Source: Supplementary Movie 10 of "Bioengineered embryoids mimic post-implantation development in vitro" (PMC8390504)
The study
The authors make separate aggregates of mouse embryonic stem cells (epiblast-like, EPI) and trophoblast stem cells (TS) in hydrogel microwells, join one of each at 72-75 h to form an "EpiTS embryoid", and test how tissue architecture and signalling pathways affect its development.

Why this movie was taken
It belongs to a set comparing an untreated embryoid with ones given a WNT, TGF-β or BMP inhibitor. Here the embryoid, from about 100 ESCs and 100 TSCs per well with an epithelialized EPI aggregate, received the BMP inhibitor Noggin (200 ng/ml) from 96 to 120 h. Brightfield is grey; red is the T/Bra:mCherry reporter in the ESC-derived part; green is TS:GFP cells. The ESC line is also listed as carrying Sox1:GFP, but the legend assigns green only to TS cells. Single panel; one image every 2 h; the printed clock (hours of culture) runs from 98 to 168 h. Scale bar 200 µm. The first frame shows a smaller field with black borders.

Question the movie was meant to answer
With BMP signalling inhibited early, does T/Bra signal appear, when and where, and do the embryoid's size and shape change?

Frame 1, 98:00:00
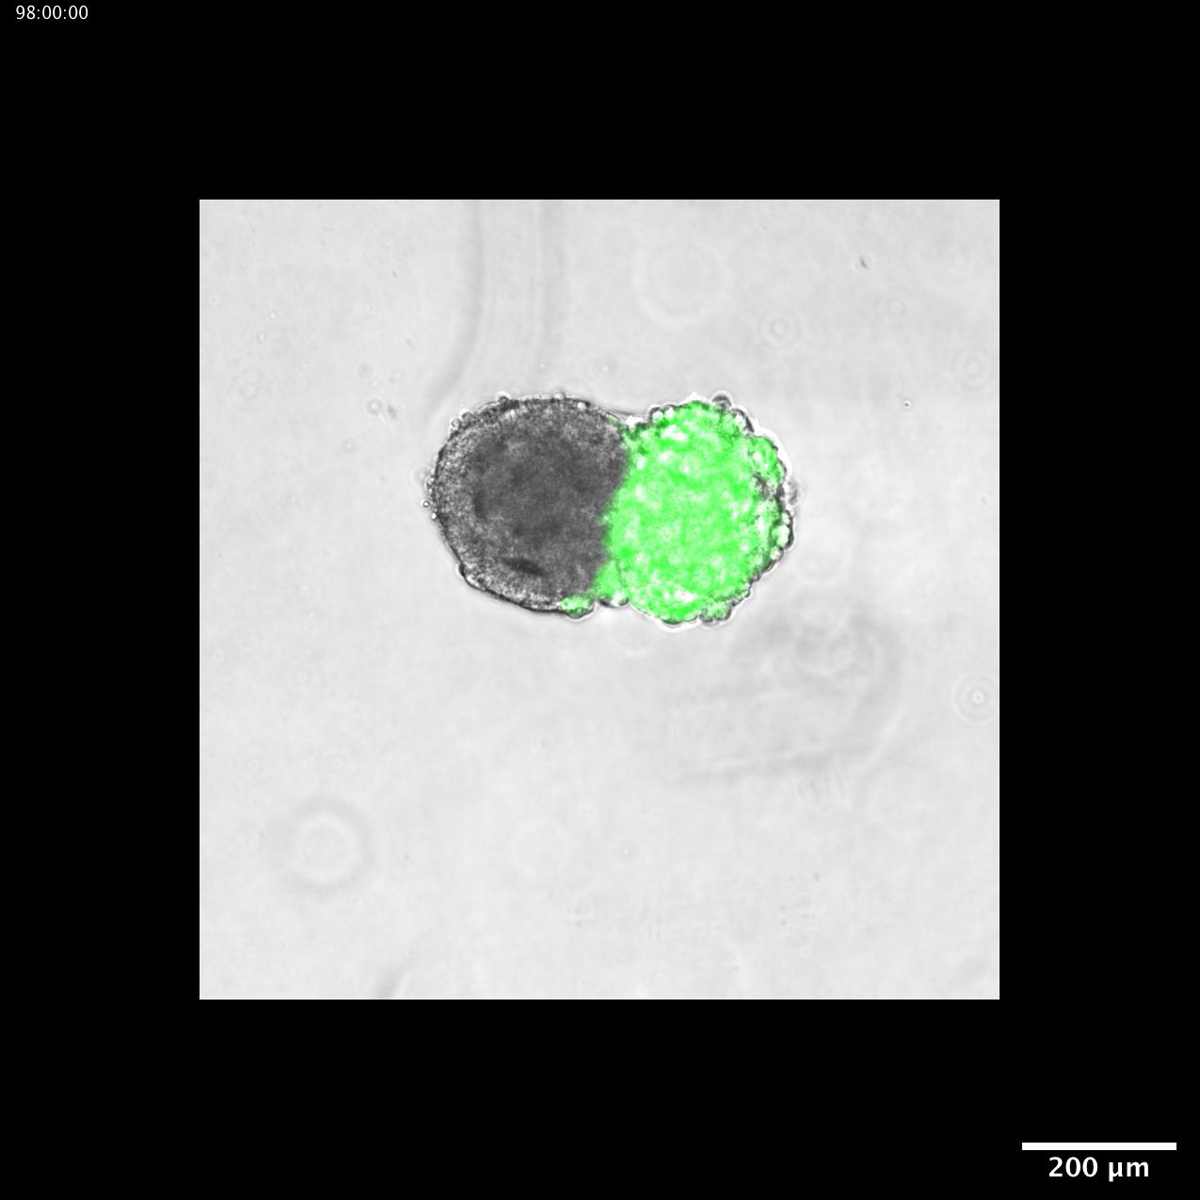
This embryoid rebuilds two neighbouring tissues of the early post-implantation mouse embryo: an epiblast-like (EPI) epithelium made from embryonic stem cells, and a trophoblast (TS) aggregate standing in for extraembryonic ectoderm. In the embryo, BMP4 from the extraembryonic ectoderm induces Wnt3 in the adjacent epiblast, and WNT with Nodal then switches on T/Bra where the primitive streak forms. Noggin binds BMP ligands outside the cell and keeps them from their receptors, so adding it from 96 to 120 h tests whether EPI cells need that early signal to start T/Bra, and to localise it, or whether WNT and Nodal activity suffices.

Two hours into Noggin, the two tissues are firmly joined but unmixed. TS:GFP cells fill one half up to a sharp boundary, with only a few spread onto the EPI flank beside the junction. The EPI half has a smooth outline and a paler rim around a dense core, consistent with an epithelialized wall, whereas rounded cells bulge from the TS surface, suggesting looser packing at its edge. A small dark slit within the EPI may be a lumen, but brightfield cannot settle this. No T/Bra:mCherry is detectable, so the EPI shows no sign yet of primitive-streak-like identity. The whole embryoid is roughly 470 µm long, with two lobes of similar size and no elongation beyond the joined pair.

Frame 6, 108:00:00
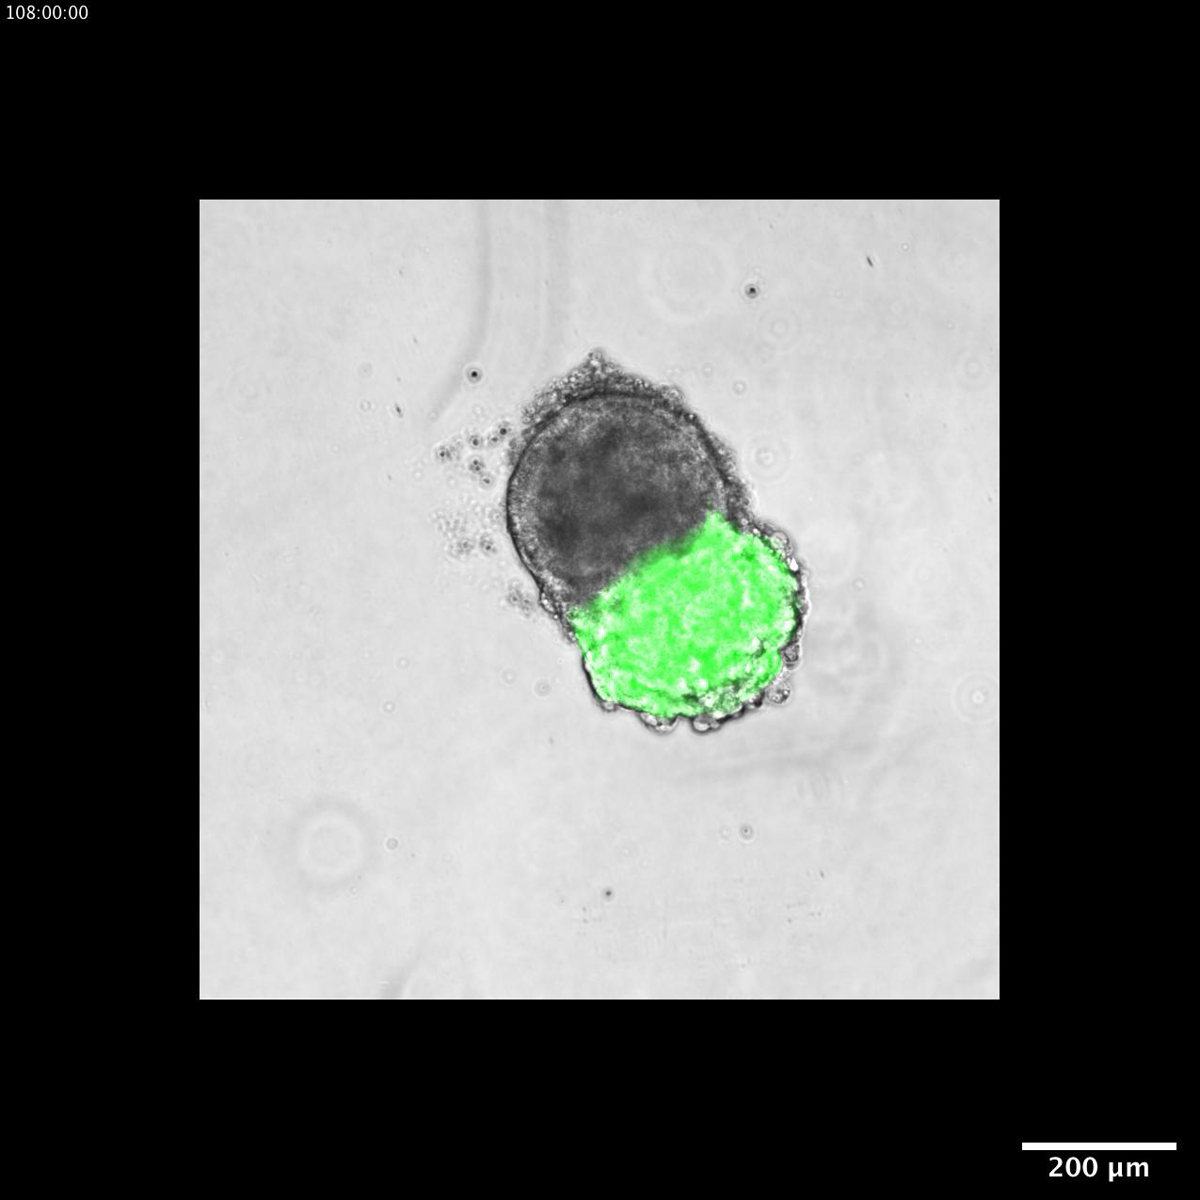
The EPI and TS tissues are consolidating their junction without further mixing, and T/Bra:mCherry is still undetectable after about 12 h of Noggin. That fits blocked BMP input, but EPI cells may simply not yet be due to switch T/Bra on, and this movie has no untreated comparison. The waist at the junction fills out from about 235 to 270 µm while the TS aggregate keeps nearly the same outline, so the change comes mainly from EPI tissue spreading at the join, probably because cell adhesion and surface tension favour a more compact shape. The small TS:GFP patch on the EPI flank is no longer distinct by 108 h.

The EPI keeps a smooth, well-defined wall while unlabelled rounded cells and fragments gather outside it from about 104 h, forming a cap at the pole farthest from TS. These are probably dying or excluded ESC-derived cells, though brightfield cannot show their fate. The slit persists to 106 h, then blurs as the embryoid turns, so lumen collapse cannot be inferred. The embryoid remains about 470 µm long, excluding shed material: no net elongation yet.

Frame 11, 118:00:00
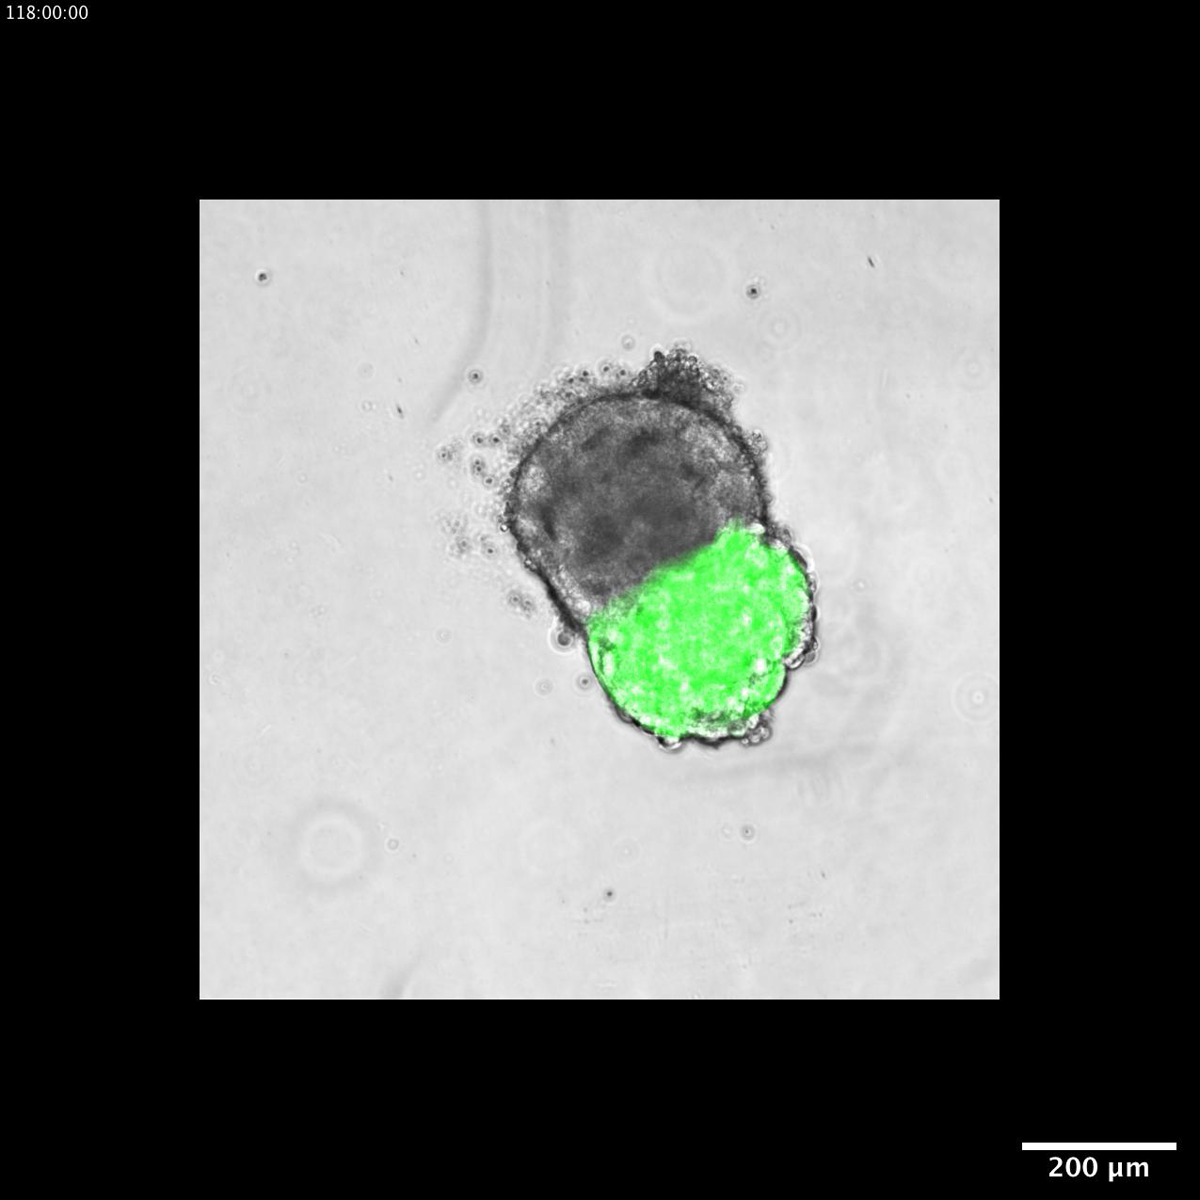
The EPI tissue is growing while the TS tissue holds roughly constant size, so the embryoid gets wider at its EPI end rather than longer. The EPI broadens gradually from about 290 to 330 µm, while overall length, excluding shed cells, stays near 450-475 µm. Epiblast-like cells typically divide fast, so proliferation probably drives this. Swelling of an internal cavity is also possible, but only diffuse dark patches show inside, with no clear lumen.

T/Bra:mCherry is still undetectable after 22 h of Noggin, including in EPI cells touching TS. This extends the delay without proving that BMP loss causes it. TS:GFP cells still meet the EPI at a sharp boundary, so expansion has not led to mixing.

By 112 h the shed cells on the EPI's far pole gather into a compact clump, and more loose cells collect on one shoulder by 118 h. The EPI wall beneath stays continuous, so this looks like continued shedding, probably of dying cells, rather than breakdown of the epithelium.

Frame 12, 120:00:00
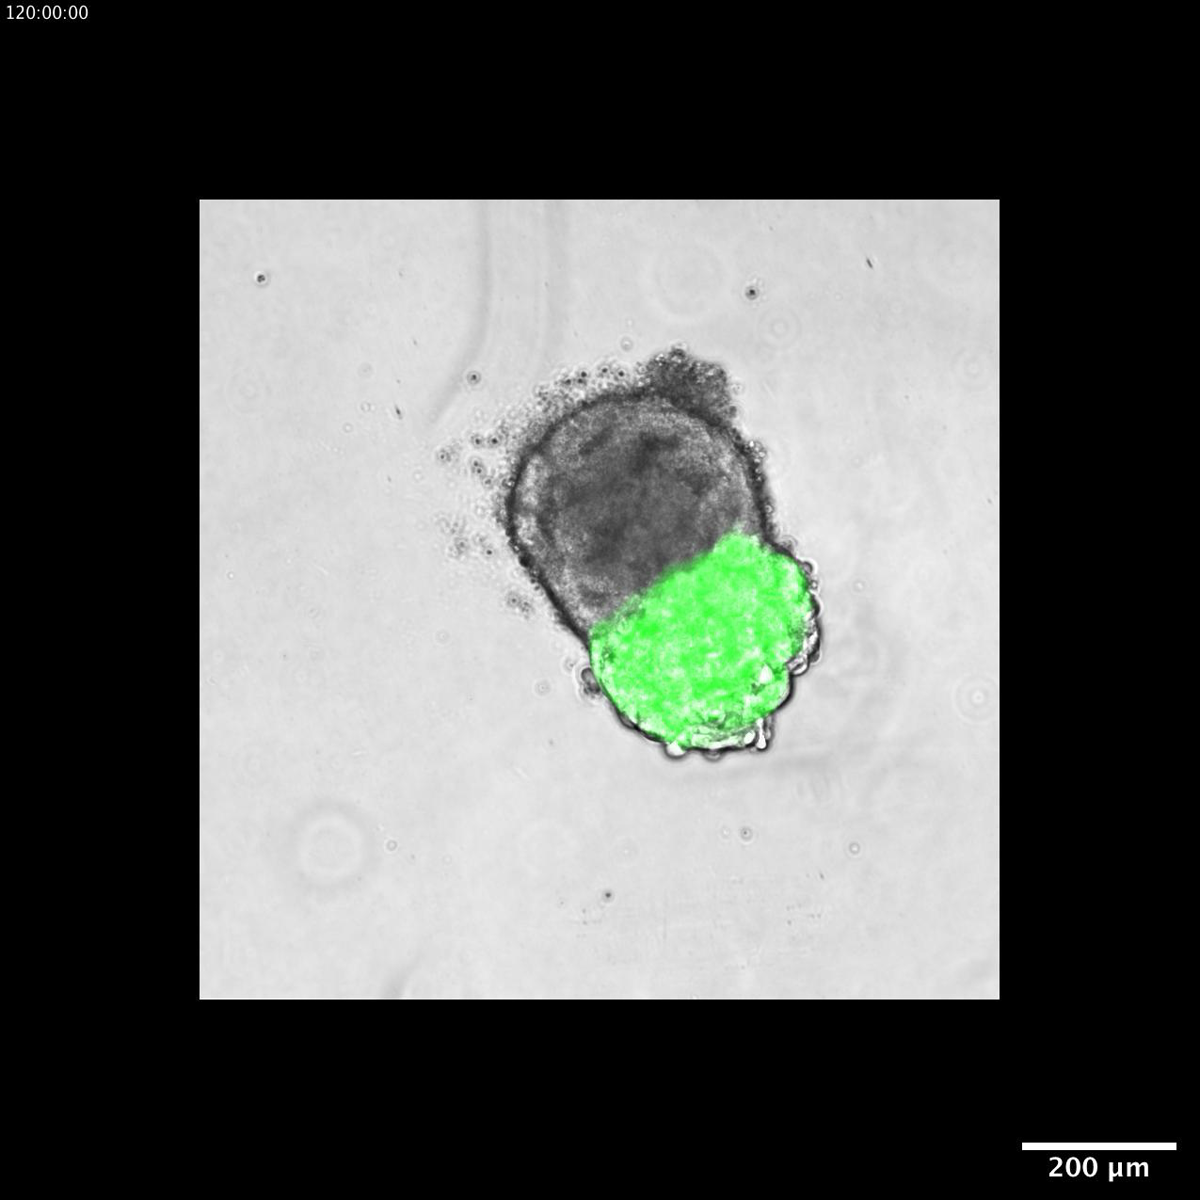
The EPI tissue reaches the scheduled end of Noggin exposure still without detectable T/Bra:mCherry, even beside the TS cells. The whole 96-120 h window has therefore produced no visible primitive-streak-like reporter response. Once Noggin is removed, any BMP made by the TS cells could again reach EPI receptors. A later signal would fit release from inhibition, but could equally reflect slow, BMP-independent WNT/Nodal activation or the time mCherry needs to mature.

The EPI may be extending slightly along the axis of the pair: its boundary with TS lies roughly 15 µm farther from the EPI's free pole, while its width stays near 330 µm. Growth could do this, but a small tilt could too, so one interval does not establish elongation. The boundary stays sharp and the EPI wall continuous. Shed cells at the far pole form a denser clump, suggesting they stick together rather than disperse.

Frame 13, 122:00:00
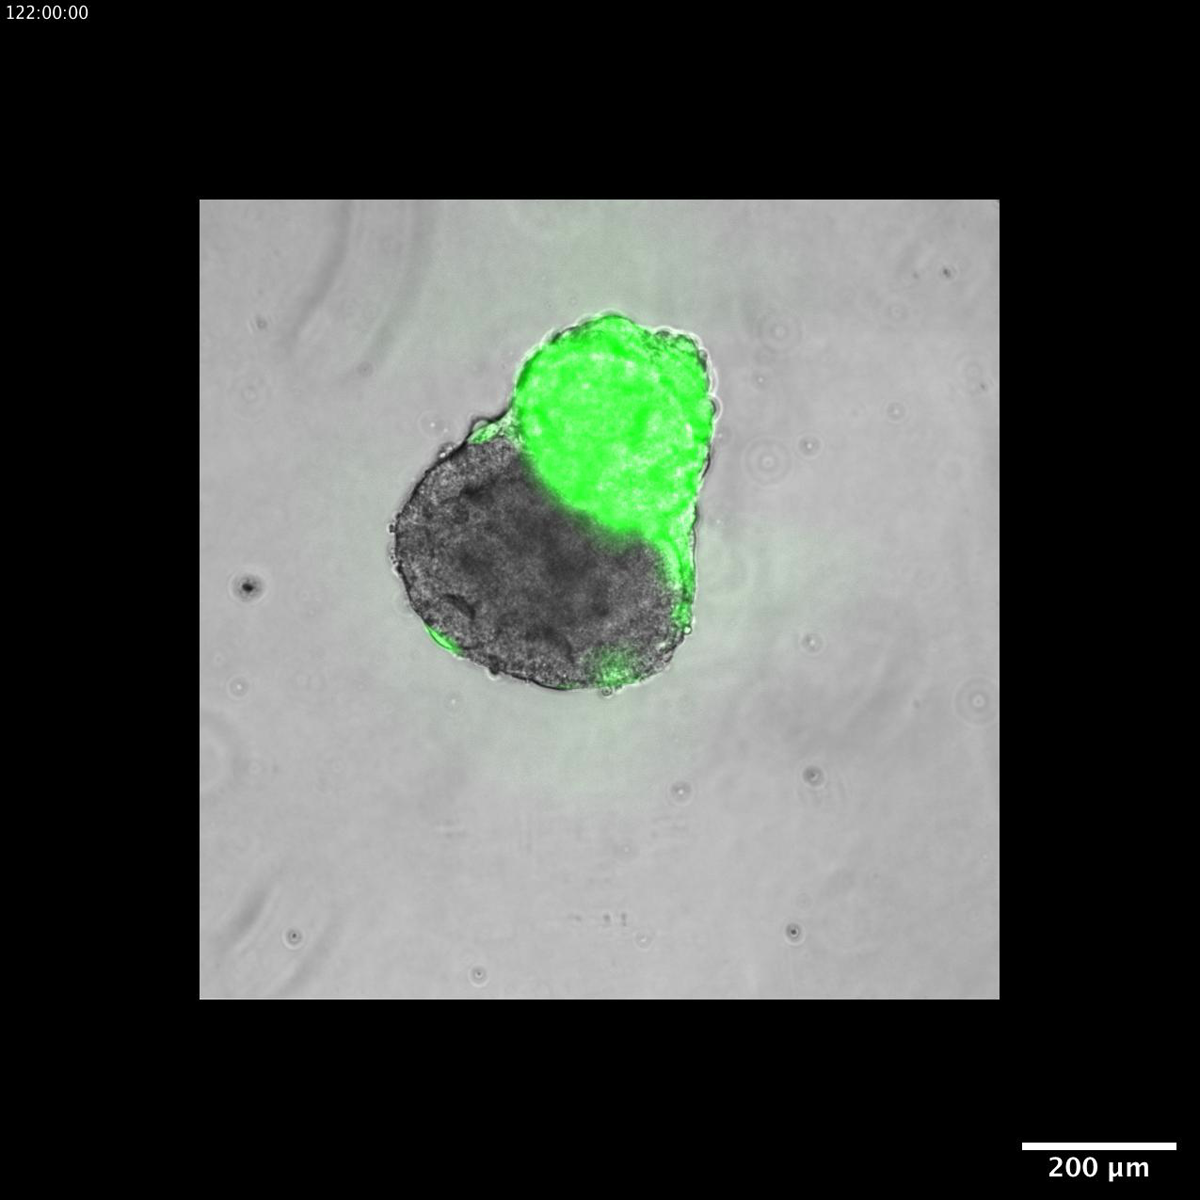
The EPI tissue has probably just come out of its inhibitor. The embryoid is turned over, and its halo of shed cells and polar clump are gone, as expected if the medium was exchanged at 120 h. The clump was therefore only loosely attached, and the EPI surface beneath it is intact.

The new view shows TS:GFP cells reaching over the EPI: a thin tongue runs from the junction down one flank, and a few cells cover the opposite shoulder. The main interface remains sharp, so TS cells appear to spread along the outside rather than mix inward. GFP throughout TS is also recorded about a quarter brighter than at 120 h, so thin or dim cells hidden until now can show; this need not be new migration. Two isolated GFP patches near the EPI's far pole could be flattened TS cells or early Sox1:GFP expression.

The EPI now spans about 400 µm, but rotation, rather than two hours' growth, probably explains most of that. T/Bra:mCherry remains undetectable under these brighter imaging conditions, as expected so soon after washout.

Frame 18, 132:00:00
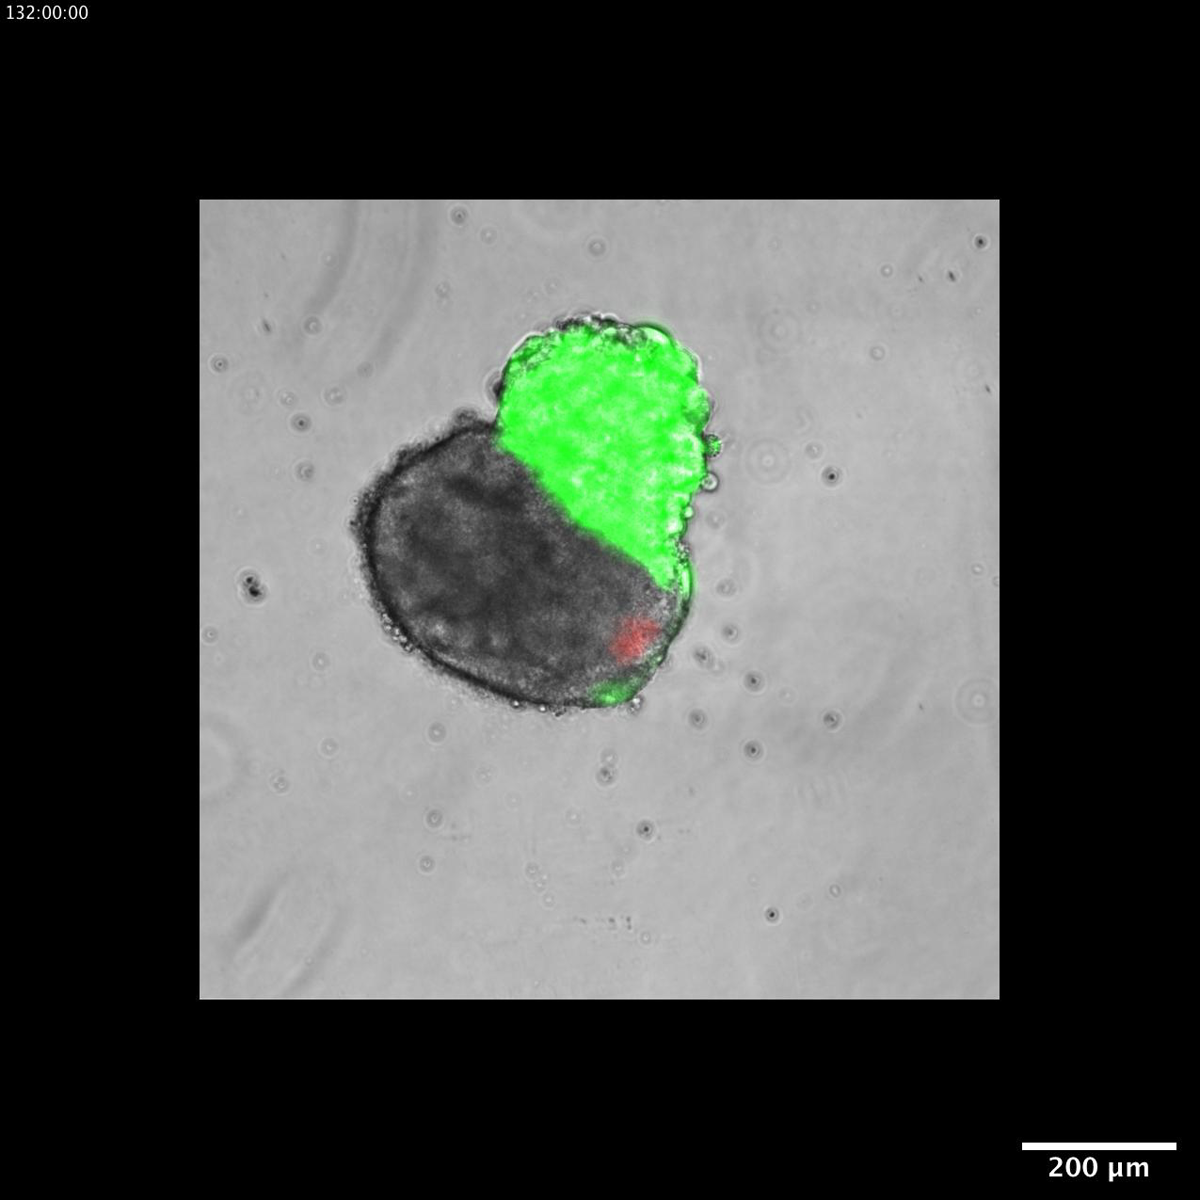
EPI cells now switch on T/Bra, the first sign of primitive-streak-like identity, and do so in one place. T/Bra:mCherry is a faint speck at 130 h and a brighter patch, roughly 60 µm across, at 132 h. The patch lies inside the EPI flank where the TS tongue spreads, about 70 µm beyond that end of the interface; EPI cells along the rest of the boundary stay negative. TS contact alone is therefore not enough, and some local cue or difference in competence has probably broken symmetry.

Onset comes about 10 h after scheduled Noggin removal. Recovered BMP signalling inducing WNT would fit, but so would slow BMP-independent WNT/Nodal activation. Both the rise within 2 h and mCherry's maturation lag imply that transcription began earlier.

The EPI lengthens along the interface from about 400 to 435 µm, probably by proliferation, while TS size is steady and shed cells reappear on the far wall. TS:GFP on the opposite shoulder is gone by 124 h, so coverage there was not stable.

